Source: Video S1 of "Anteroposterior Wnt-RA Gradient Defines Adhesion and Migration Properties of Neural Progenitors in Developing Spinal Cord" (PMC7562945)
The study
The authors compare cell-cell adhesion and migration of neural progenitor cells (NPCs) from different positions along the head-to-tail axis, using mouse embryonic neural tube and human stem-cell-derived NPCs, and test the part played by Wnt and retinoic acid signalling.

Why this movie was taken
It is the human version of their cell-sorting assay, in which two differently coloured NPC populations are dissociated, mixed (1:1 in the described protocol) and left to re-aggregate in culture. Colour-labelled human H9 embryonic stem cells were differentiated into rostral NPCs (GFP, green) or caudal NPCs (mCherry, red). The colours mark only which population a cell belongs to. No drug treatment is mentioned. Single panel, live imaging with a 4x objective in an incubator at 37°C. The caption says one image every 10 min for 48 h, but the file has only about 138 distinct frames, so its exact time span is unsure. No printed clock or scale bar is seen in the two frames checked.

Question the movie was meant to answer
When rostral and caudal human NPCs are mixed, how do the two populations arrange themselves relative to each other over time?

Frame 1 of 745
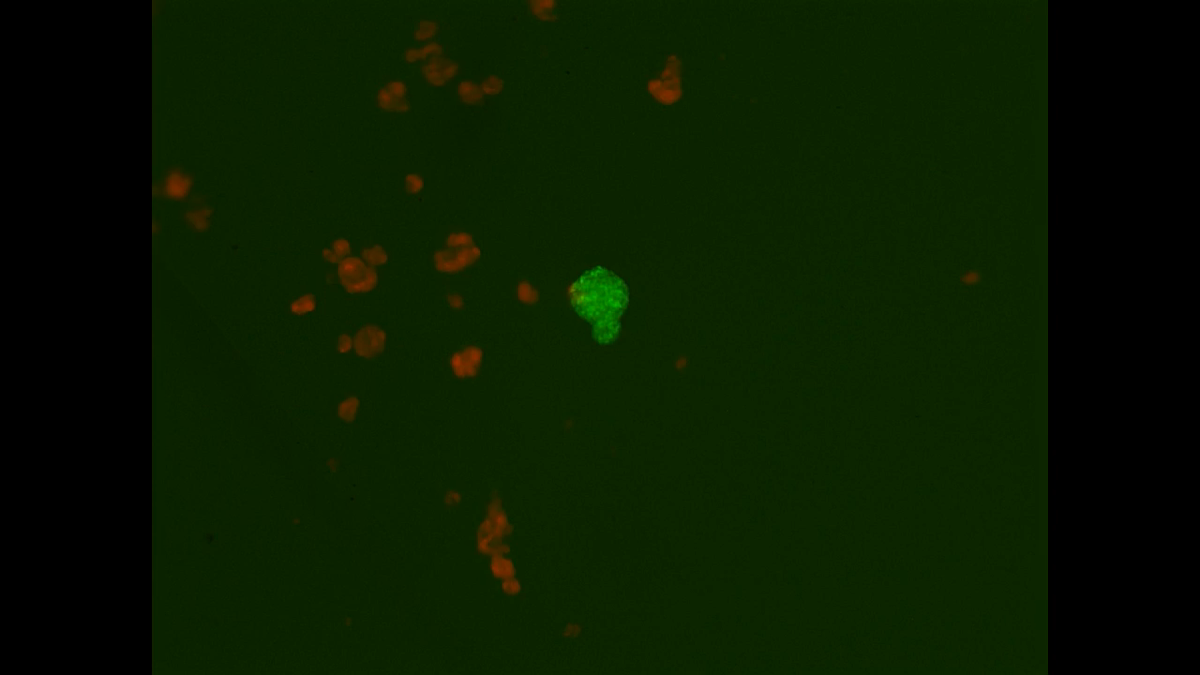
Neural progenitors are the epithelial cells that build the neural tube. They normally hold together through cadherin junctions pulled on by cortical actomyosin, and in the embryo their position along the head-to-tail axis is set partly by Wnt and retinoic acid. Here rostral (GFP) and caudal (mCherry) human progenitors share one culture, so the assay asks whether axial identity also changes how cells stick and move. From other sorting work, equal, compatible adhesion should give intermixed aggregates, whereas differences in adhesion, cortical tension or motility should give separate domains.

The two populations are already largely apart in this first frame. The rostral cells form one compact, multicellular mass with a smaller lobe, which may be a second cluster still fusing. The caudal cells are spread among many small, lumpy clumps, some with a paler centre that could be a cavity or just defocus. Only a small mCherry patch on the flank of the rostral mass shows the populations in apparent contact.

Like cells have therefore probably joined before filming began, although incomplete dissociation could also leave such clumps. Separation alone does not yet show sorting; the informative test is what happens when caudal clumps meet the rostral mass.

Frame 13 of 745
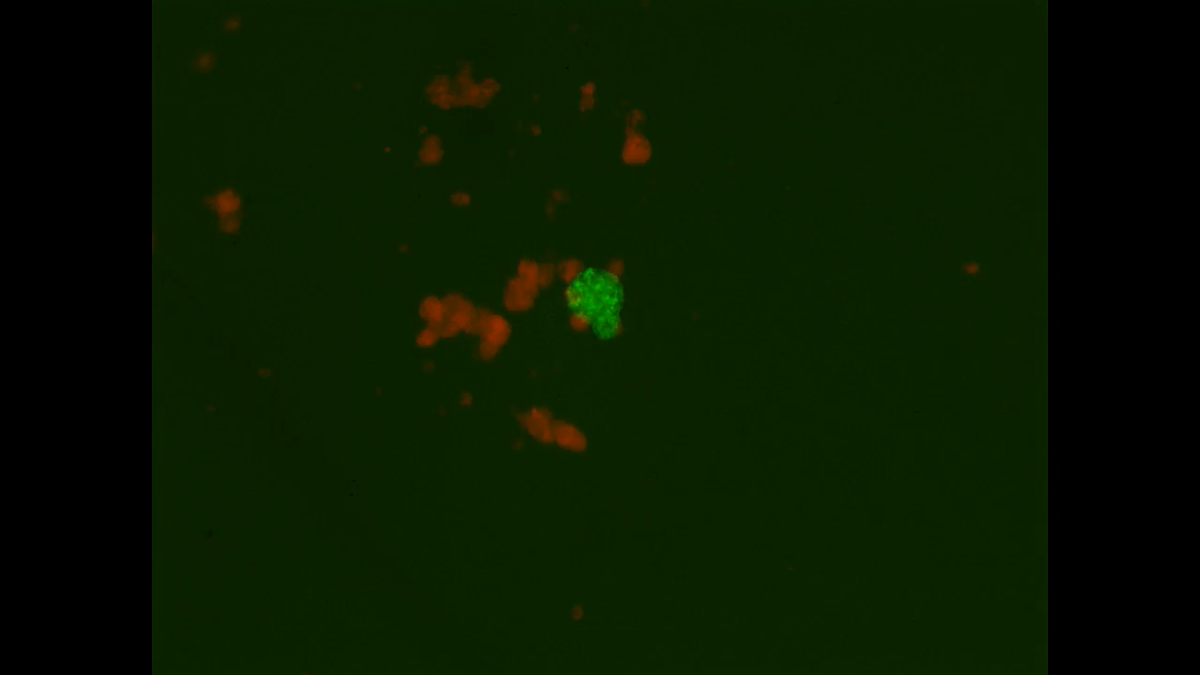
The caudal progenitors are now being gathered into fewer, larger aggregates and brought up against the rostral mass. Clumps that lay separately beside it have joined into a chain and a second cluster, and several small mCherry clumps now sit around its edge. In a 2D view, some of these contacts could be overlap at different heights.

The approach is probably largely passive. Whole clumps shift by more than their own width in abrupt steps while the rostral mass stays almost in place, which fits settling or drift in the medium better than crawling or attraction. Once clumps touch, cadherin adhesion probably holds them, and caudal clumps keep lumpy outlines because cortical tension has not yet rounded them.

The rostral mass remains a coherent GFP domain, with a slightly shallower neck at its lobe that hints at fusion. Caudal cells sit at its margin with no clear invasion, but contact is too recent to call this sorting.

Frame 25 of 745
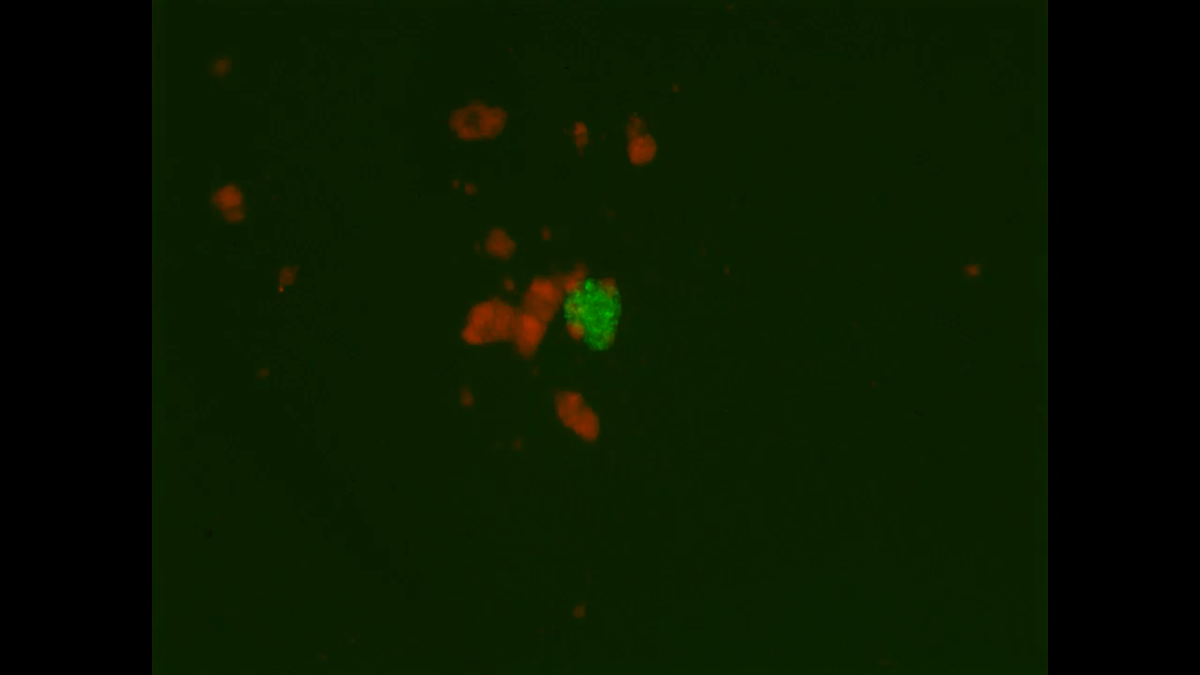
The caudal progenitors are now joining one another and compacting. The chain and the neighbouring cluster meet and form one continuous mCherry aggregate, linked through small clumps to the rostral flank. After the quick contact, its separate bumps blend more slowly into a smoother outline, and the two-lobed clump below shortens. This is what growing cadherin contacts and cortical actomyosin tension would do, so the rounding that seemed absent earlier is now under way. The loose upper clump tightens into a ring, perhaps by curling around a gap; a true lumen cannot be established.

Several caudal clumps on different sides move inward while distant ones barely shift, so simple uniform drift no longer fits. Settling toward a low point in the dish is a possible cause.

The rostral lobe is nearly absorbed, supporting fusion. Small caudal clumps lie flatter against the rostral mass, suggesting some adhesion between populations, but the GFP domain stays coherent without clear mixing.

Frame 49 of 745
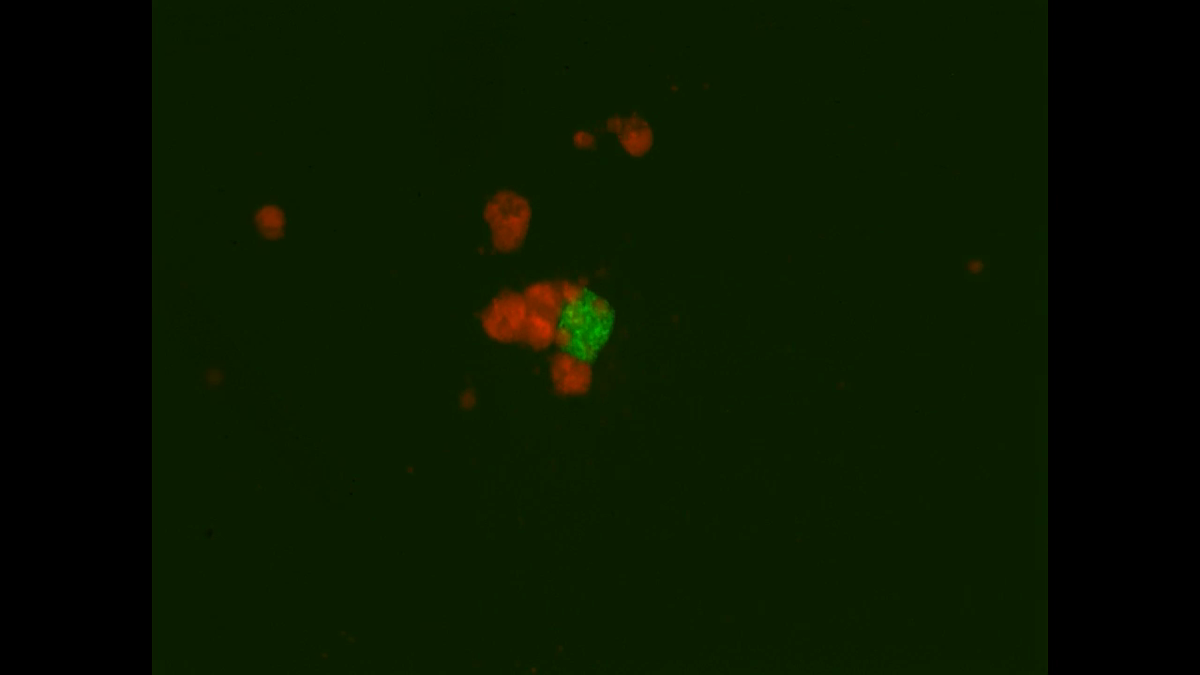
The caudal progenitors are now attached to the rostral mass on more than one side, and a difference between the two kinds of contact begins to show. The loose upper clump moves abruptly onto a smaller caudal clump, then fuses with it more slowly into one pear-shaped aggregate with a smoothing neck. Its single gap breaks up into small pits, which argues for loosely packed cells closing up rather than a stable lumen.

The large caudal aggregate shortens and closes most of its gap with the rostral flank, while the lower clump reaches the rostral mass and rounds up. Caudal–rostral borders stay sharp, with small mCherry patches at the margin or overlying it.

The rostral mass becomes angular, with corners where caudal clumps attach. Attached clumps are probably tugging on it as they contract, so the populations likely do adhere, though pressing or rotation could also reshape it. Segregation is being maintained, but seams remain inside the caudal aggregate too, so slow fusion could still explain the border.

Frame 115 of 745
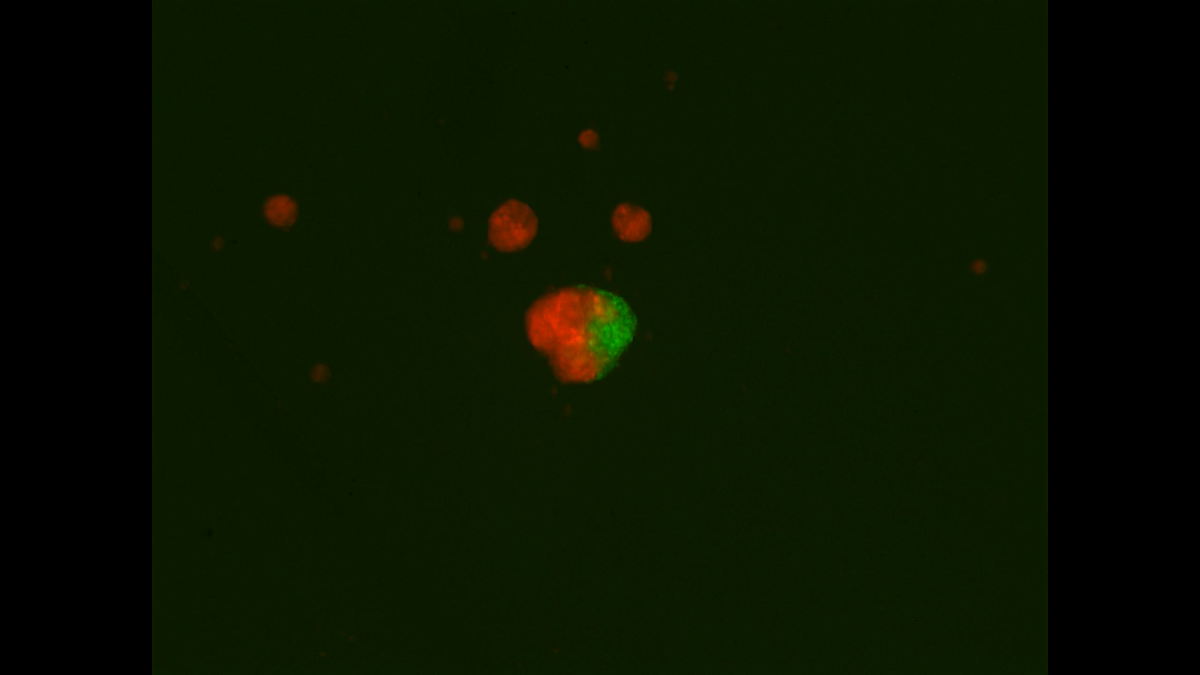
The two populations are now consolidating into one aggregate, adhering to each other but keeping separate territories. The lower caudal clump, which had touched mainly the rostral mass, broadens its contact with the large caudal aggregate until the gap closes, leaving only a shallow notch. Over the same period the caudal–rostral border widens and persists. This weakens slow fusion as its sole explanation and favours preferential caudal–caudal adhesion, although merging at the surface does not show that cells intermingle.

The rostral mass loses its corners and becomes a cap sharing a nearly continuous outer contour with the caudal cells. Such wetting implies real cross-population adhesion, probably with actomyosin tension minimising the exposed surface. Thin GFP extensions at both ends of the border hint at rostral spreading over caudal tissue; mixed signal near the border could be overlap in depth or local mixing.

The unattached pear-shaped aggregate rounds gradually into a near-sphere, so caudal cells compact without rostral contact. Its neighbour also rounds, then shifts abruptly toward the main aggregate, more like passive drift than crawling.

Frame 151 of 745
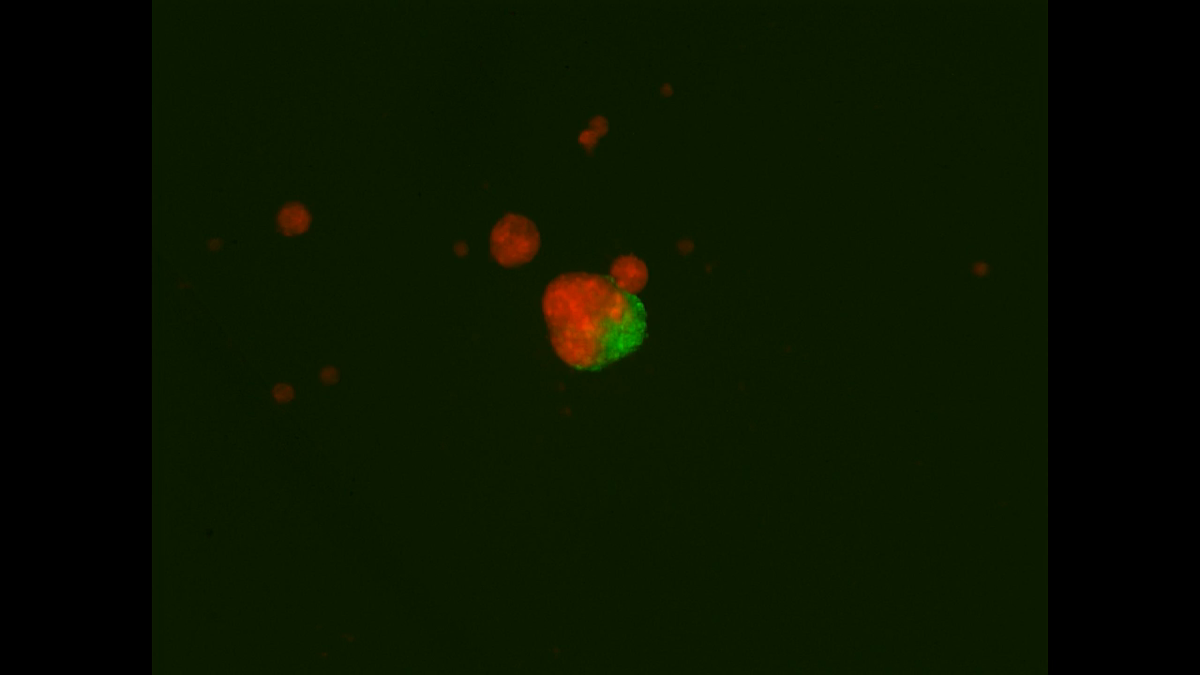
The joined caudal progenitors are completing their fusion while the rostral cells remain a separate cap. The notch between the two caudal lobes fills in slowly until their outer contour is nearly smooth, as expected if cadherin contacts grow and cortical tension minimises exposed surface. Internal patchiness remains, so this shows tissue rounding, not full cell intermixing.

The rostral–caudal border persists through this remodelling, which further supports segregation. It becomes more oblique, and the visible GFP cap narrows while a GFP rim extends under the lower caudal margin. Slight rotation, rostral spreading or caudal cells overlapping the cap could each produce this, so engulfment remains unproven.

The neighbouring caudal sphere abruptly reaches the upper end of the border late in the interval, as other small clumps also shift or appear, again favouring passive transport. Its sharp neck shows that fusion has barely begun. Because it touches down beside both populations, whether it spreads onto caudal or rostral cells is now an informative test of adhesive preference.

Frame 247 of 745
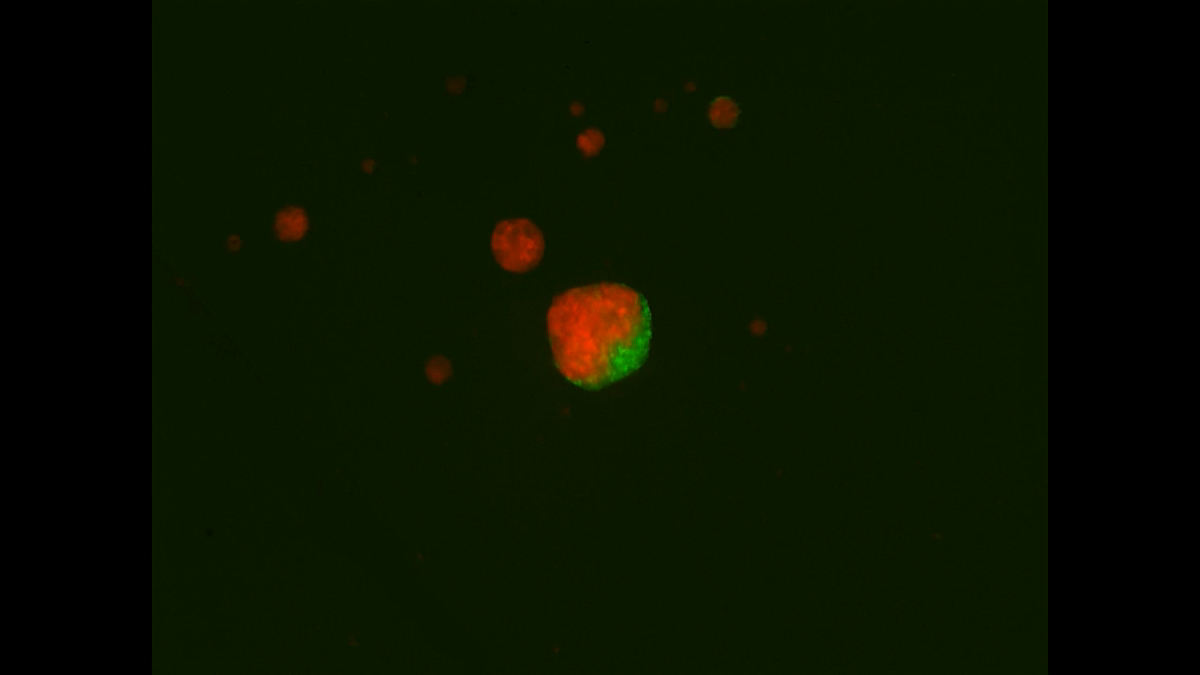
The caudal progenitors have absorbed the sphere that landed at the upper end of the border, giving the adhesion test a first answer. Its sharp neck opens early in the interval, leaving a shoulder that then flattens slowly. That fits fast growth of adhesive contact followed by slower rounding under cortical tension. The new mCherry tissue becomes continuous with the caudal domain instead of spreading over the outside of the rostral cap, which supports caudal–caudal preference, although some of it may overlie GFP cells in depth.

The rostral cap thins into a crescent, and its GFP rim now runs up the outer side of the added tissue. The rostral cells are therefore probably being displaced or spreading outward as caudal cells take the interior. Rotation remains possible, and the upper-left caudal surface is still bare, so engulfment is at most partial.

A small aggregate arriving from outside also seems to carry a faint GFP edge around mCherry cells, a tentative second example of this arrangement. The neighbouring large caudal sphere stays round and unattached, so proximity alone does not bring fusion.

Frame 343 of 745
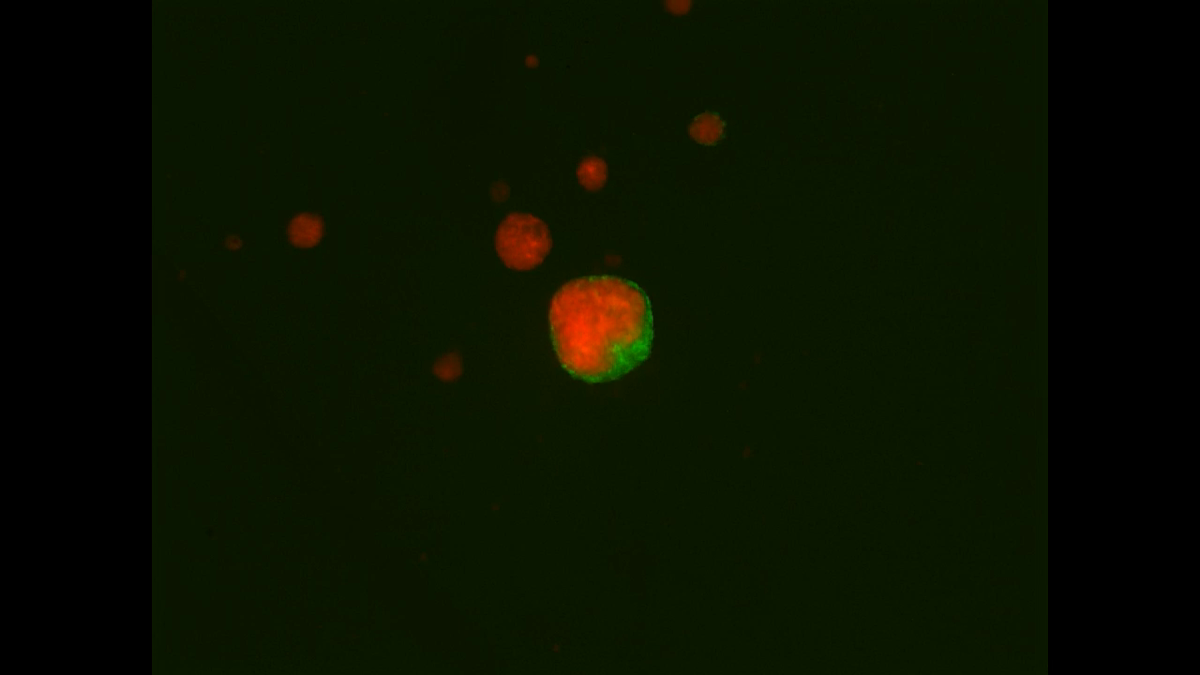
The rostral progenitors are now spreading around the caudal tissue, so the arrangement is moving from side-by-side toward envelopment. The GFP cap gradually thins while a fine GFP rim lengthens from both of its ends, over the top and up the opposite caudal flank. Extension in both directions argues against rotation as the main cause. The rim is still faint and broken over the upper caudal shoulder, so engulfment is incomplete.

In other sorting systems, the population with lower tissue surface tension wraps the more cohesive one. By that logic caudal cells are probably more cohesive here, through stronger adhesion, higher cortical tension or both. The aggregate becomes rounder, but the caudal domain keeps an inward notch filled by rostral cells, so the internal border has not yet relaxed.

The small mixed aggregate now shows clearer GFP specks around an mCherry core, strengthening it as a second example. Scattered rostral cells there may have sorted outward individually, which could also contribute to the main rim. Elsewhere, a small caudal clump joins another and rounds up, while the large sphere remains separate.

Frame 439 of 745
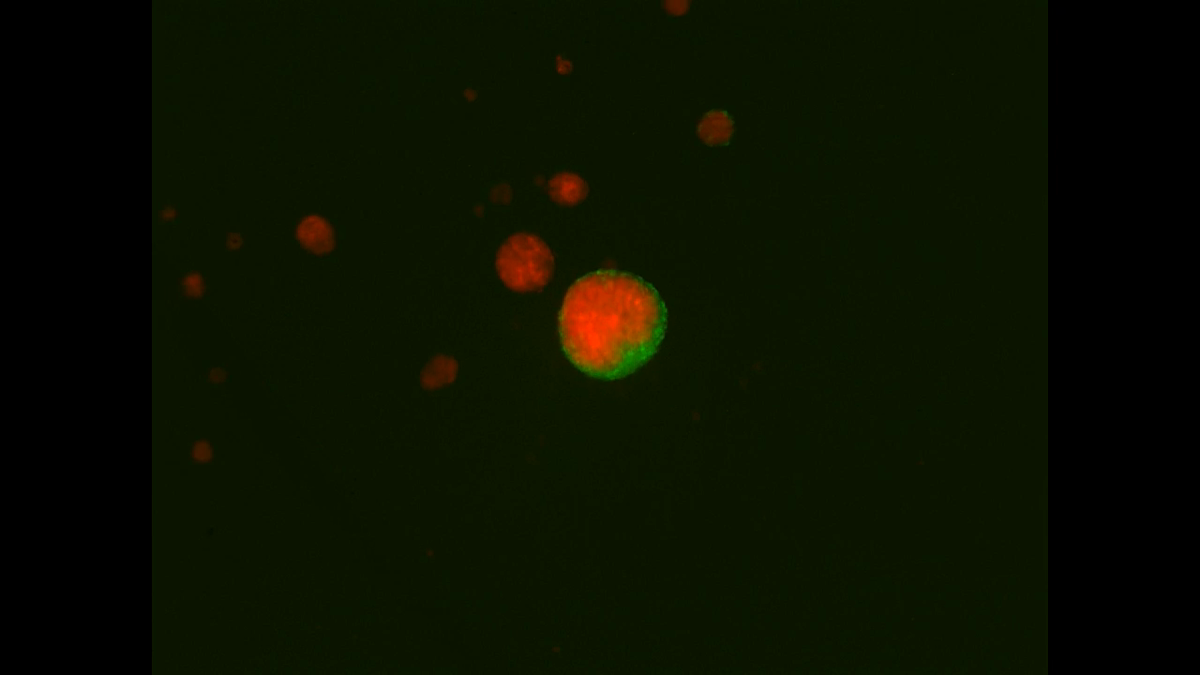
The rostral progenitors have now almost closed their rim around the caudal tissue in the plane seen here. The rim edges about four-fifths of the aggregate's outline at the start of the interval and nearly all of it by the end. A fine, beaded GFP line fills in along the flank opposite the cap, and only a short stretch of the upper caudal shoulder stays weak. Isolated caudal spheres show no such line, so it marks rostral cells rather than an optical edge.

Over the same period the cap thins from about 32% to 28% of the aggregate's diameter, while total GFP does not fall. Rostral cells are therefore probably being moved from the cap into the rim rather than lost. The rostral-filled notch becomes somewhat shallower, as expected if tension along the caudal–rostral interface shortens it. The border is still clearly indented, however, so the internal surface relaxes more slowly than the rim spreads.

The shell remains lopsided, thick at the cap and thin elsewhere, and one plane cannot show whether it also closes above and below. The small mixed aggregate becomes smoother and rounder and keeps GFP cells at its edge, so the arrangement is stable there too.

The large caudal sphere drifts closer but shows no fusion. If it touches, the rostral rim may determine whether caudal cells can still meet directly.

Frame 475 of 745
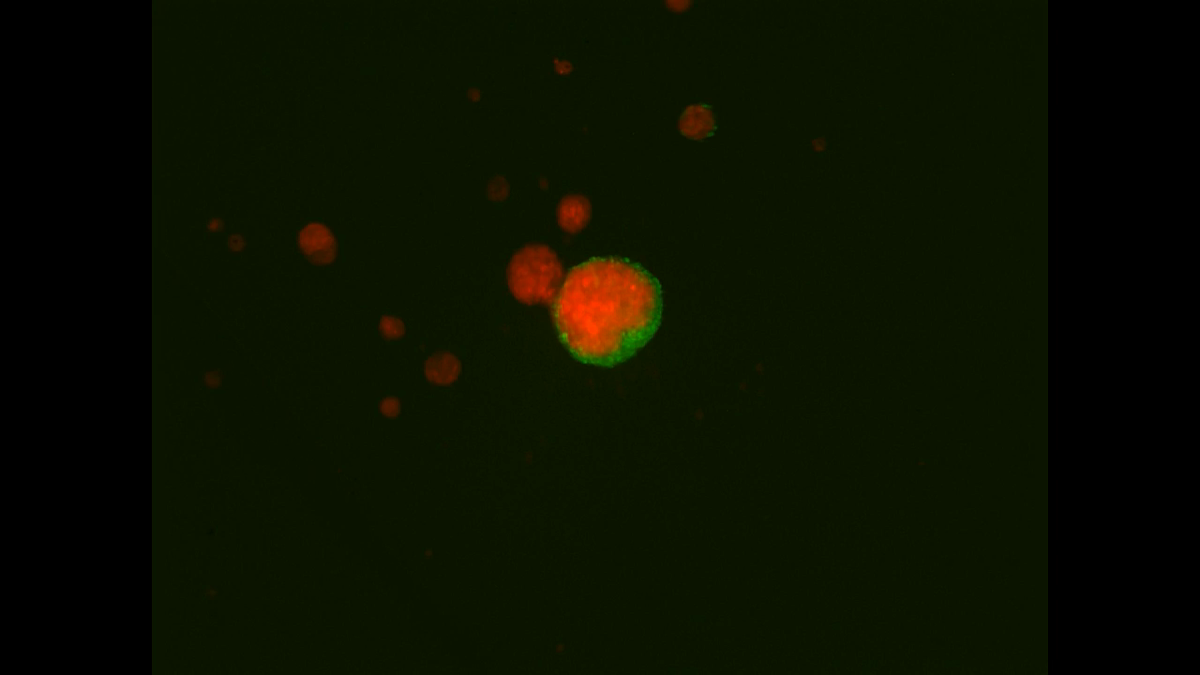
The large caudal sphere now meets the main aggregate, starting the test of whether a rostral covering blocks caudal fusion. The gap closes gradually, and contact is made on the upper flank, where the GFP rim is weakest but by now continuous. Just after touching, a fine GFP line still lies between the two caudal tissues, and mCherry dips sharply across it. A thin rostral layer therefore probably separates the caudal cells at first, although rim cells above or below the contact could project onto the same line. The contact broadens slightly by the latest moment, so adhesion is beginning, perhaps first between caudal and rostral cells. The neck is still sharp. Small clumps elsewhere jump between images, so transport probably brought the sphere in.

The rostral-filled notch persists with little change in depth, while the cap beside it keeps thinning. GFP spots along the lower caudal flank become clearer, but the shell stays lopsided.

The small mixed aggregate shows GFP mainly on one side, probably through turning; its rostral cells remain peripheral. An isolated caudal clump rounds from an oval, as expected from cortical tension.

